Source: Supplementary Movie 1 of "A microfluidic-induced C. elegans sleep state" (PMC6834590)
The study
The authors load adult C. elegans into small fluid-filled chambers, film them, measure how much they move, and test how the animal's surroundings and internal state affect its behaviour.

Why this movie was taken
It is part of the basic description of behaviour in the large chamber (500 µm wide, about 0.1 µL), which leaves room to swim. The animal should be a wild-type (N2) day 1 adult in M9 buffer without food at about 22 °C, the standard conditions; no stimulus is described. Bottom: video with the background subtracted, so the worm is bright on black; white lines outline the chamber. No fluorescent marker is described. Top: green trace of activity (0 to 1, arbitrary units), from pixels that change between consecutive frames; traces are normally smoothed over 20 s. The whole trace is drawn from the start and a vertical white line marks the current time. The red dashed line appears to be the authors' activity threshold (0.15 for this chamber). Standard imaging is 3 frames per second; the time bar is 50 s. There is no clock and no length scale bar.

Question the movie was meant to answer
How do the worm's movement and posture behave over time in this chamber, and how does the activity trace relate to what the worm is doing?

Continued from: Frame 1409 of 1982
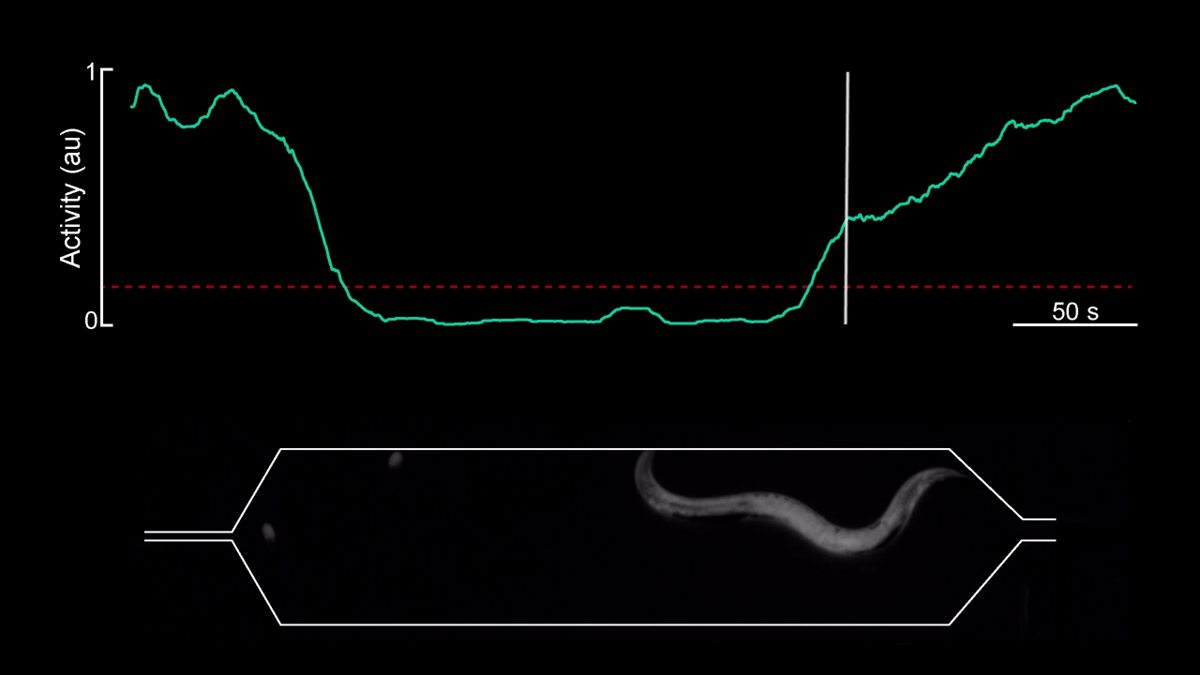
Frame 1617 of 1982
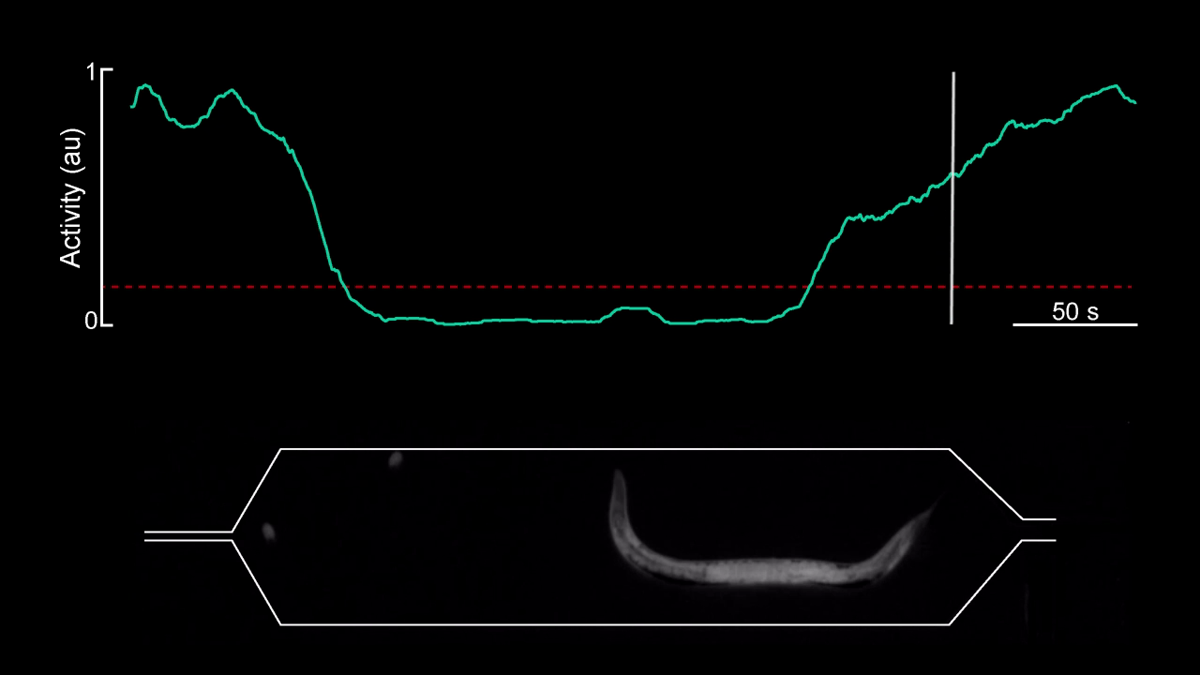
The worm returns from head-led movement to whole-body bending, and its first strong whole-body movement is probably a reversal. For the first 16 s or so, the head keeps swinging along the side wall and the body creeps forward by about a tenth of its length. The trunk straightens as its old midbody bend shifts to near the tail, leaving the posterior the last region still curved. Then, at about 305–310 s by the time bar, the bends shift the other way, from tail to head, and the animal backs up while folding into a deep C. It keeps backing until about 322 s, a retreat of about a third of its body length, through S shapes and a near-loop of the anterior, before it comes forward again. Body-wall muscle on both sides is therefore being driven strongly along most of the body, though the stroke rate is unresolved.

The motor circuit has probably crossed from local head drive to coordinated trunk oscillation, with the backward programme engaged first. In other worms a reversal followed by a deep turn is a common way to reorient, though this animal still faces the open chamber.

Activity plateaus near 0.42 during the partial phase, then climbs to about 0.59. Bend depth already matches the earlier active bout, so the lower activity probably reflects slower or intermittent strokes, plus smoothing. Such strong bending argues against persistent weakness, but not against recovery from fatigue.

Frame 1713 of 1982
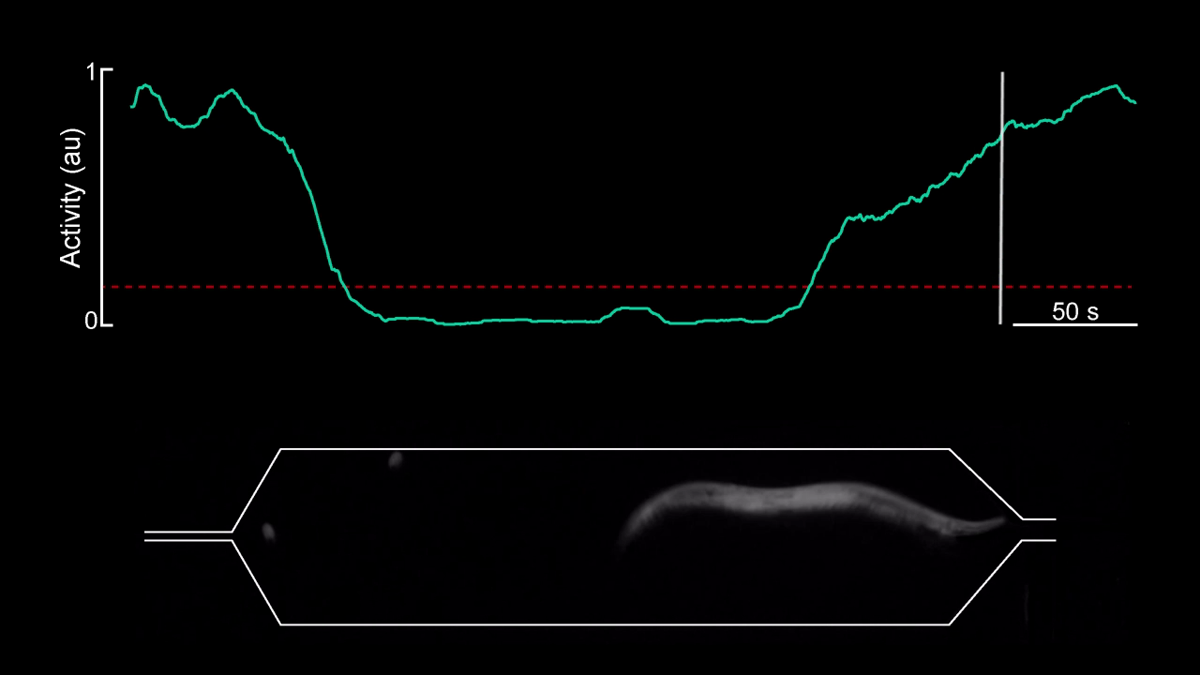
The worm now sustains whole-body swimming, and in the last few seconds it turns to face the tapered end again. Within about 5 s by the time bar its anterior rolls into a tight coil, the deepest bend of this recovery, but it uncoils still facing the open chamber. For the next 10 s or so it alternates between U shapes and S shapes with the head bent to either side, so strong drive reaches muscle on both sides. Then, between about 348 and 350 s, the blunt head swings round and the body is thrown into a C across the chamber, with the fine-tipped tail trailing on the far side. By the current posture the head probes the narrow exit and the blurred tail half points into the chamber. This is a completed reorientation, guided perhaps by contact with both side walls.

Activity rises from about 0.59 to 0.75 as turns and strokes follow one another without pause, which fits strokes becoming faster or more continuous, though the sampled postures cannot give their rate. The worm gains little ground because it turns in place.

The worm stopped within seconds, yet it has taken nearly 80 s from crossing the threshold to reach this level. That asymmetry fits rapid inhibition followed by gradual rebuilding of arousal, probably through neuromodulators, but slow recovery from fatigue could look similar.

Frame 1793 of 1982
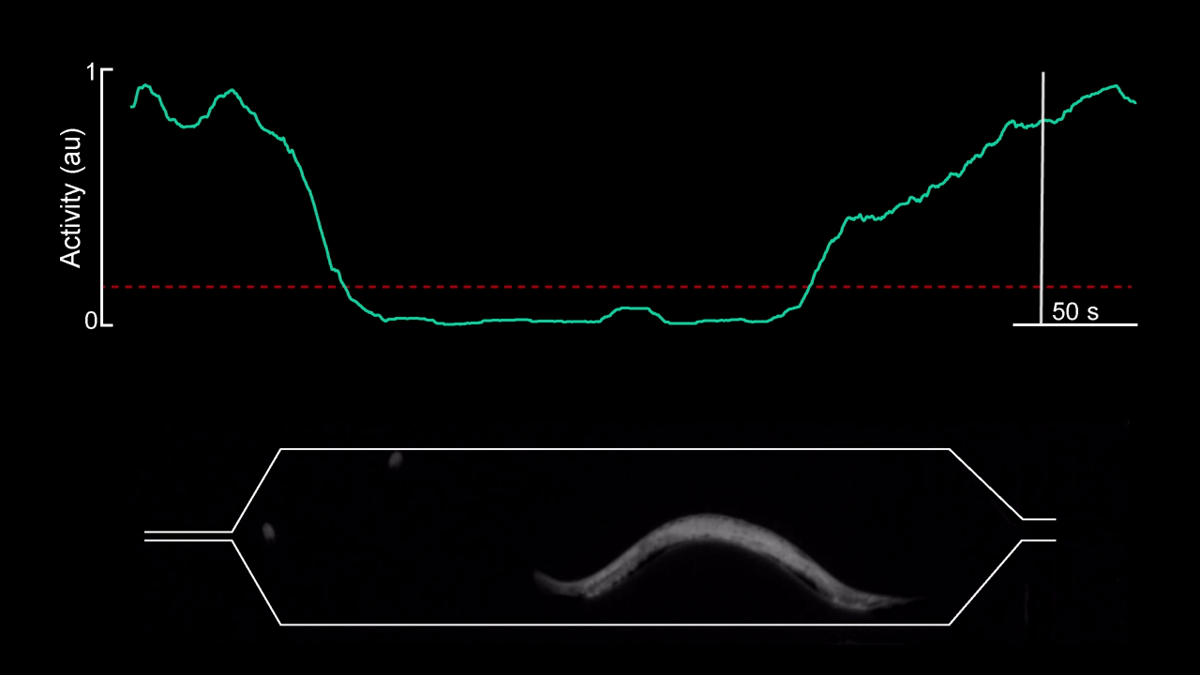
The worm has re-entered its earlier active range and uses it to leave the tapered end, by backing off and turning. For the first 8 s or so by the time bar, the head stays at the narrow exit and probes from side to side while the trunk arches into a deep U. At about 360–361 s the whole animal moves tail-first by about a fifth of its length, drawing the head along the side wall. The head then curls tightly one way and the other, the body folds into a C, and by the current posture the blunt head faces the open chamber with the whip-like tail behind it. Backing away followed by a deep, omega-like turn is a known *C. elegans* way to leave an obstacle or threat; after a heat pulse, for example, worms reverse and then make an omega turn (PMC5030097). Here contact with the exit or wall may have prompted it, but nothing in the movie shows that it did.

The premotor network has therefore probably switched from forward to backward command and back again within a few seconds, with strong one-sided contraction for the turn. Wave direction during the retreat is unresolved at this sampling.

Activity levels off near 0.79, so recovery comes in steps rather than as one steady ramp. Vigorous output at this level makes lasting fatigue less likely, but does not show that the pause was sleep.

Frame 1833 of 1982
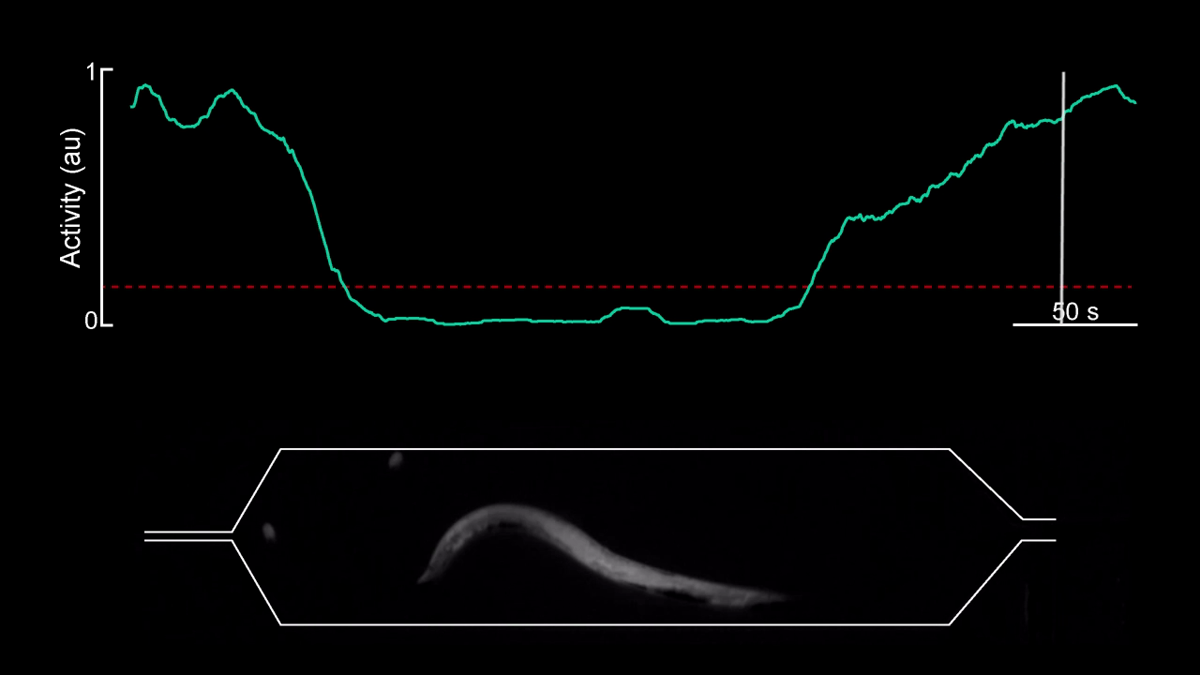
The worm continues its active bout and makes good headway toward the open chamber, advancing about 30% of its body length in roughly 8 s by the time bar. For the first 5 s or so the head keeps meeting the side wall with the front half in a U, yet the body still gains almost a fifth of its length. The head then leaves the wall and the whole animal moves on headward.

During this advance, a new bend near the head reappears farther back along the body, while the older, opposite bend shifts from the anterior toward the tail and flattens. That fits a head-to-tail wave giving forward thrust, as forward-command drive would produce, although a missed stroke could mimic it. Pushing off the wall may have helped; the probable eggs stay put, giving no sign of bulk flow, though they may be stuck.

Activity barely changes, from about 0.80 to 0.82, because pixel change records movement, not progress.

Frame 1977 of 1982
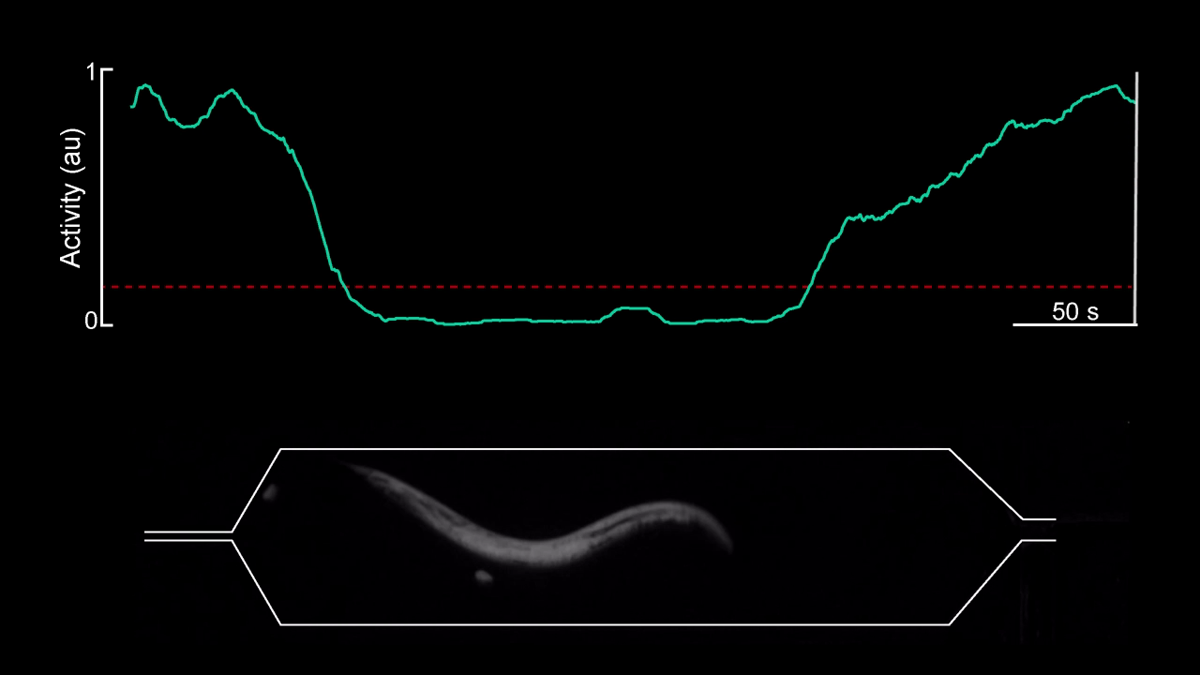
The worm now combines full-strength swimming with navigation: it swims to the far tapered end, probes there and turns back. In the first 5 s or so its head advances by about a third of a body length. For roughly the next 15 s the head stays near the wall while deep bends form on opposite sides. The animal then folds into a C across the chamber's width, and within about 5 s the blunt head leads back toward the open chamber, with the fine-tipped tail trailing. This is an omega-like turn, probably using strong one-sided contraction prompted by wall contact, although the wall may also have guided the bend.

The probable eggs begin to shift while the head is still well away from them, so they were not stuck, as the last note allowed: the strokes themselves stir the fluid. Later, body contact may also push them about.

Activity peaks near 0.93 and ends at about 0.87, back at its starting level. The full recovery of vigour and reorientation without any described stimulus fits reversible behavioural quiescence. It argues against injury, but neither proves sleep nor excludes recovery from fatigue.

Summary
In *C. elegans*, motor neurons alternate body-wall muscle contraction between the two sides, and state-controlling neurons can silence that rhythm. By the time bar, this worm swam vigorously for about 70 s, with deep C and S bends and several about-turns near one tapered end. It then advanced, backed up with bends running tail to head, and froze in mid-wave by about 74 s; the rigid body still slid tailward until about 86 s. Activity was below threshold from about 87 to 274 s. During this quiescence the body stayed sharply bent while the bends slowly changed, with one brief movement at about 191–200 s. Movement returned at the head at about 260 s. Whole-body bending followed at about 305–310 s and probably began as a reversal. Activity reached 0.75 by about 351 s. The worm turned to the near exit, backed off, turned again, crossed the chamber, turned at the far end and finished at about 407 s at its starting activity. Known neuromodulatory circuits, perhaps including RIS, could produce such switches, but no neuron was observed here.

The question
The movie answers it clearly for this one animal, and only partly for the chamber in general. Behaviour alternates between vigorous swimming with frequent turns (frames 1–337) and quiescence with a retained, slowly changing S (457–1257), then returns through head movement (1265–1481) to swimming (1497–1977). In other work, adult worms in liquid also alternate swimming with rests lasting minutes, in a sharply bent posture (PMC7478975, PMC2834598). The trace separates these states well, but it measures pixel change, not progress, direction or posture. It barely registers slow bending (705), turns a 10 s movement into a longer, later bump (953), gives intermediate values when mainly the head moves (1409) and counts passive sliding (361–417). It trails the movement by several seconds, so threshold crossings come about 13–14 s after the bends freeze and after the head restarts. Whether the quiescence is sleep is not answered, because this movie does not test arousal.

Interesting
First, the last strokes before the stop formed a reversal, and the first strong whole-body movement after it probably did too. RIS is linked to both stops and reversals (PMC6736843), so one circuit might couple them. The event before the stop is clear; with one animal the coupling is a guess. Scoring wave direction at many entries and exits, with calcium imaging of RIS and the backward command neurons, would test it.

Second, recovery ran from head to trunk, with about 45 s of mainly head movement, and took far longer than the stop. This could mean head circuits escape inhibition before recruiting the trunk. I am confident of the order, not the mechanism. Imaging head and ventral-cord motor neurons across many exits, or activating head neurons during quiescence, would test it.

Third, the resting body did not simply relax: while the tail hook opened, the midbody bend deepened from about 75° to 140°, and a 10 s movement then restored the flattened head bend without ending quiescence. This suggests regional muscle tone and perhaps a partial arousal, but elasticity, drift and wall contact are real alternatives for the slow changes. Muscle calcium imaging, with paralysed worms as a passive control, and weak stimuli before and after such movements would separate these.

